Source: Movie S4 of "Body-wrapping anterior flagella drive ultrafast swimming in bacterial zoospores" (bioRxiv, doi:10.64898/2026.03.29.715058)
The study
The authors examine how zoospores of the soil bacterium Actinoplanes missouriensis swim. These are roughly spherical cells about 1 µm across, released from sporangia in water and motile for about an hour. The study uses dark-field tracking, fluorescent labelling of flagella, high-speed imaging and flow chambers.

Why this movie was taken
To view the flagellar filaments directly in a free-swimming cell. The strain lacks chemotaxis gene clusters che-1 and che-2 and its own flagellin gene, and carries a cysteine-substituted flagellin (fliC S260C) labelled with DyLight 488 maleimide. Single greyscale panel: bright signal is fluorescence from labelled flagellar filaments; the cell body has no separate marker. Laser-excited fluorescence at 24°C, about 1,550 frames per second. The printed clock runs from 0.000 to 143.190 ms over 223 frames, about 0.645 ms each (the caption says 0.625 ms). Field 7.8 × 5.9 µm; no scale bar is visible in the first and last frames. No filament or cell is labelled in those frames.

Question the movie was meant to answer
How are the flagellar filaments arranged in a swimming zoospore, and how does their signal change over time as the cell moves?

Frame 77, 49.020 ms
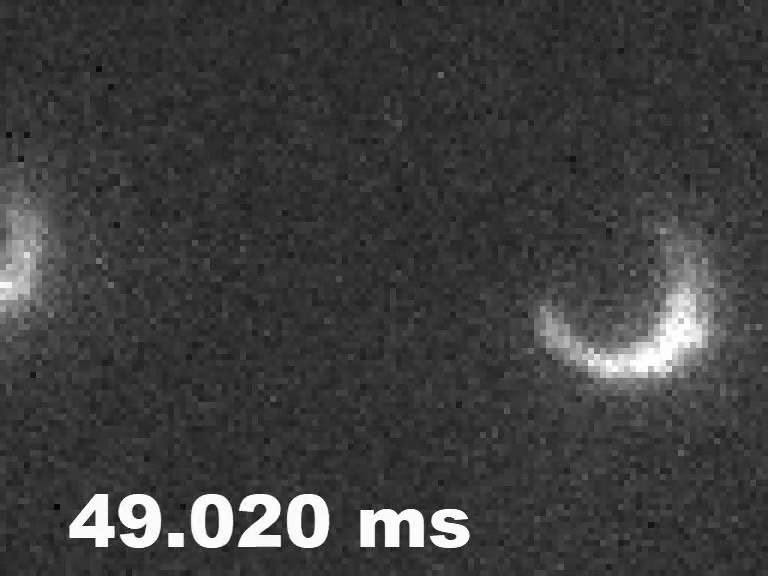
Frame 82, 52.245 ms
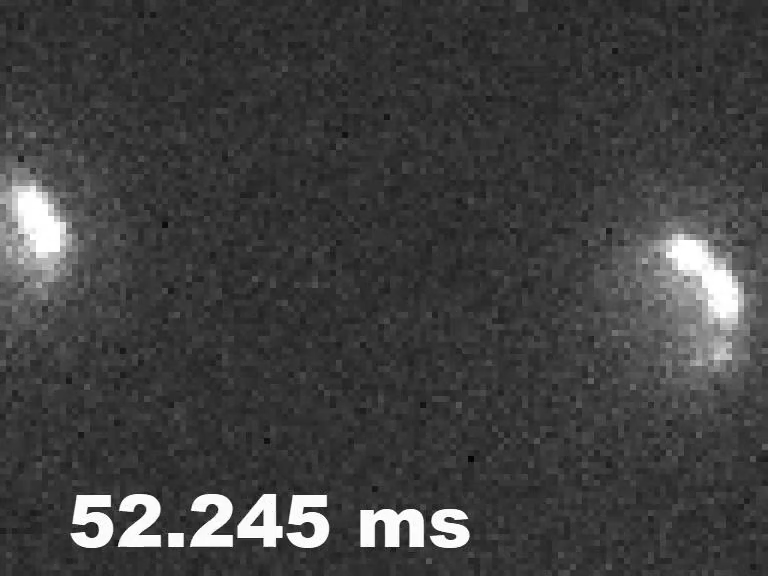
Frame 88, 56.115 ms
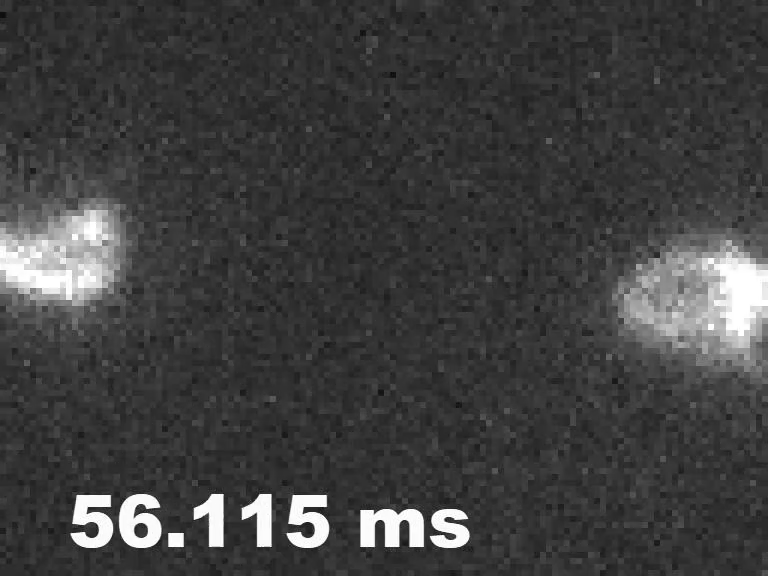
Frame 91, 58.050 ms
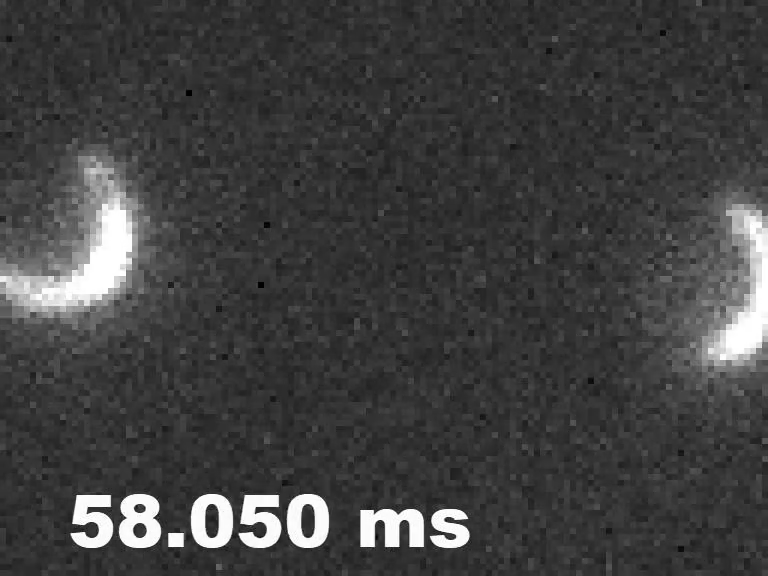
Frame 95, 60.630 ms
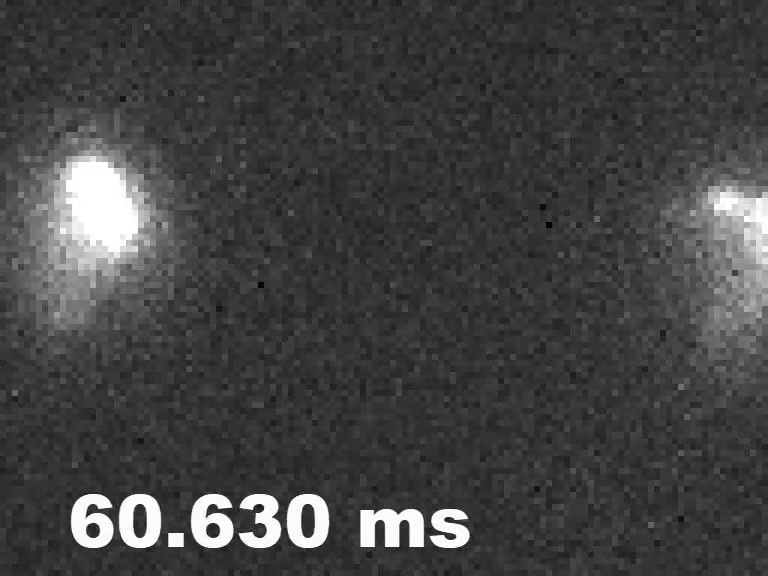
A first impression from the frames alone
Flagella form a half-ring around a body-sized gap, curving over the front and flanks of the moving cell. Seen: crescents roughly 2.4-3 µm along the curve surround a dark hollow about 1 µm wide (49.0, 58.1, 66.4, 86.4, 94.8, 112.9 ms). They bulge ahead or to the side of travel, never clearly backward. Known: many peritrichous bacteria push with a trailing bundle, and wrapped bundles have been described as a swimming mode in some polar flagellates. Inference: this tiny round cell may run with its flagella held around its front half through many cycles, like a screw collar. The body is unlabelled here, but companion recordings with the body visible support the placement.

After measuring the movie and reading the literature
Flagella wrap the front of swimming zoospores
In swimming bacterial spores the flagella form a rotating half-ring beside the cell, weighted toward the leading side, which is what the source paper itself reports.

Where the flagella of a swimming Actinoplanes missouriensis zoospore sit is the source paper's central question, and the first reader's finding is its headline result. What cannot be tested here comes first: Movie S4 has no body marker or flow tracer, and no movie shows how thrust arises or where filaments attach.

In S4, both of two cells repeatedly show a bright arc around a dark centre. The clearest arcs fit circles of 0.68-0.78 µm radius, span 170-203 degrees and run 2.1-2.7 µm. Between arcs the structure becomes a patch or two dots, as a turning bundle would, at about 103 and 129 Hz.

The signal is forward-weighted. The centroid was ahead in 34/34 and 42/42 usable frames of the two cells, and the front sector was twice as bright as the rear. That path was built from the arcs themselves, so an independent test was needed. In S3, where body and flagella have separate colours, flagella were ahead in 190 of 206 wild-type and 169 of 199 mutant track fragments, with or without correction for camera offset. The sign held in every heading quadrant, and shuffled headings gave zero. Sixteen and thirty fragments went the other way; most fragments are very short, so these may be errors, but real exceptions remain possible.

The claim that the arc is 'never clearly backward' does not hold as written. Good S4 arcs bulge mainly to a flank, with one arm behind the equator. In S6, the one cell with a visible body near glass, 6 of 13 fitted arcs pointed behind the perpendicular, and the centroid was behind the body in 23% of frames. The arc still lies beside the body and crosses it obliquely. A forward-weighted oblique collar is the safer description. S5 is a stuck cell and says nothing about heading.

The paper states the arrangement in its title, abstract and Results, and Fig. 2b draws the body inside the arc. Fig. S1 shows labelled cells swimming at roughly half the wild-type median, despite text calling them comparable. Wrapped swimming was known in Pseudomonas, Campylobacter and Caballeronia, and a front bundle in magnetotactic cocci.

One detail I did not find there: in the single S6 cell the body orbits by 0.13-0.19 µm at the bundle's period, about 86 Hz. One slow cell beside glass is a lead, not a result.

Verdict: real, rightly interpreted in the main, slightly overstated, and already in the source paper; low interest as a discovery.

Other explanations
1. Trailing bundle with the cell carried backward by flow: about 0.02. S4 alone cannot exclude it. S3 shows the same sign in all four heading quadrants in both strains, so a uniform drift fails.
2. Defocus ring: about 0.01. The arc is one-sided, switches flank each half-cycle and fills in between.
3. Dual-view channel offset: rejected for S3, where removing or keeping the constant offset changes almost nothing. Still possible for the small crescent-to-body gap in S6 (one cell, essentially one heading).
4. Collar mostly on the flank rather than the front: about 0.3 as a description for some phases or cells; supported by the flank apexes in S4 and the 6/13 rearward crescents in S6. It is compatible with forward weighting of the average.
5. Bundle extended ahead as a pulling tail: about 0.03; arcs pass the equator and cross the body.

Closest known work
Nearest: source preprint 10.64898/2026.03.29.715058 (opened), same result from the same movie; nothing in the finding is left as new beyond the flank/rear-arm detail.
PMC5711944 (opened), Pseudomonas putida: wrapped polar bundle with flagellated pole leading; differs as a slow, transient, left-handed mode.
PMC7332011 (opened), Campylobacter jejuni: leading filament wraps the body in 45% of cells; differs in having a second pushing flagellum.
PMC12820085 (opened; shares authors Nakane and Uemura), Caballeronia insecticola: wrapping like a screw thread in narrow passages; differs in confinement.
PMC7010408 (opened), coccus MC-1: spherical fast swimmer with one bundle often in front; differs in two bundles, one pushing.
PMC6158295 (search abstract only), Helicobacter suis: wrapped and extended bundles.
PMC3569393 (opened): A. missouriensis zoospores are flagellated; no swimming arrangement in the passages read.
PMC3067456, the spore flagella paper, was not in the open collection.

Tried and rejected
S6 threshold tracking failed in refractile frames; replaced by disc matching, then limited to clear-disc frames. First S3 run ran out of memory, rerun in checks. S3 triplets were first treated as if 'many cells'; they join into 206 and 199 short fragments, whose number of distinct cells is unknown. Forward-offset autocorrelation was too weak to use (0.14-0.23). Crescent angles at S4 frames 173-176 were set aside as border-clipped. S6 forward fraction (77% of 142 frames) is reported but given little weight: TIRF shows only the near side of one cell.

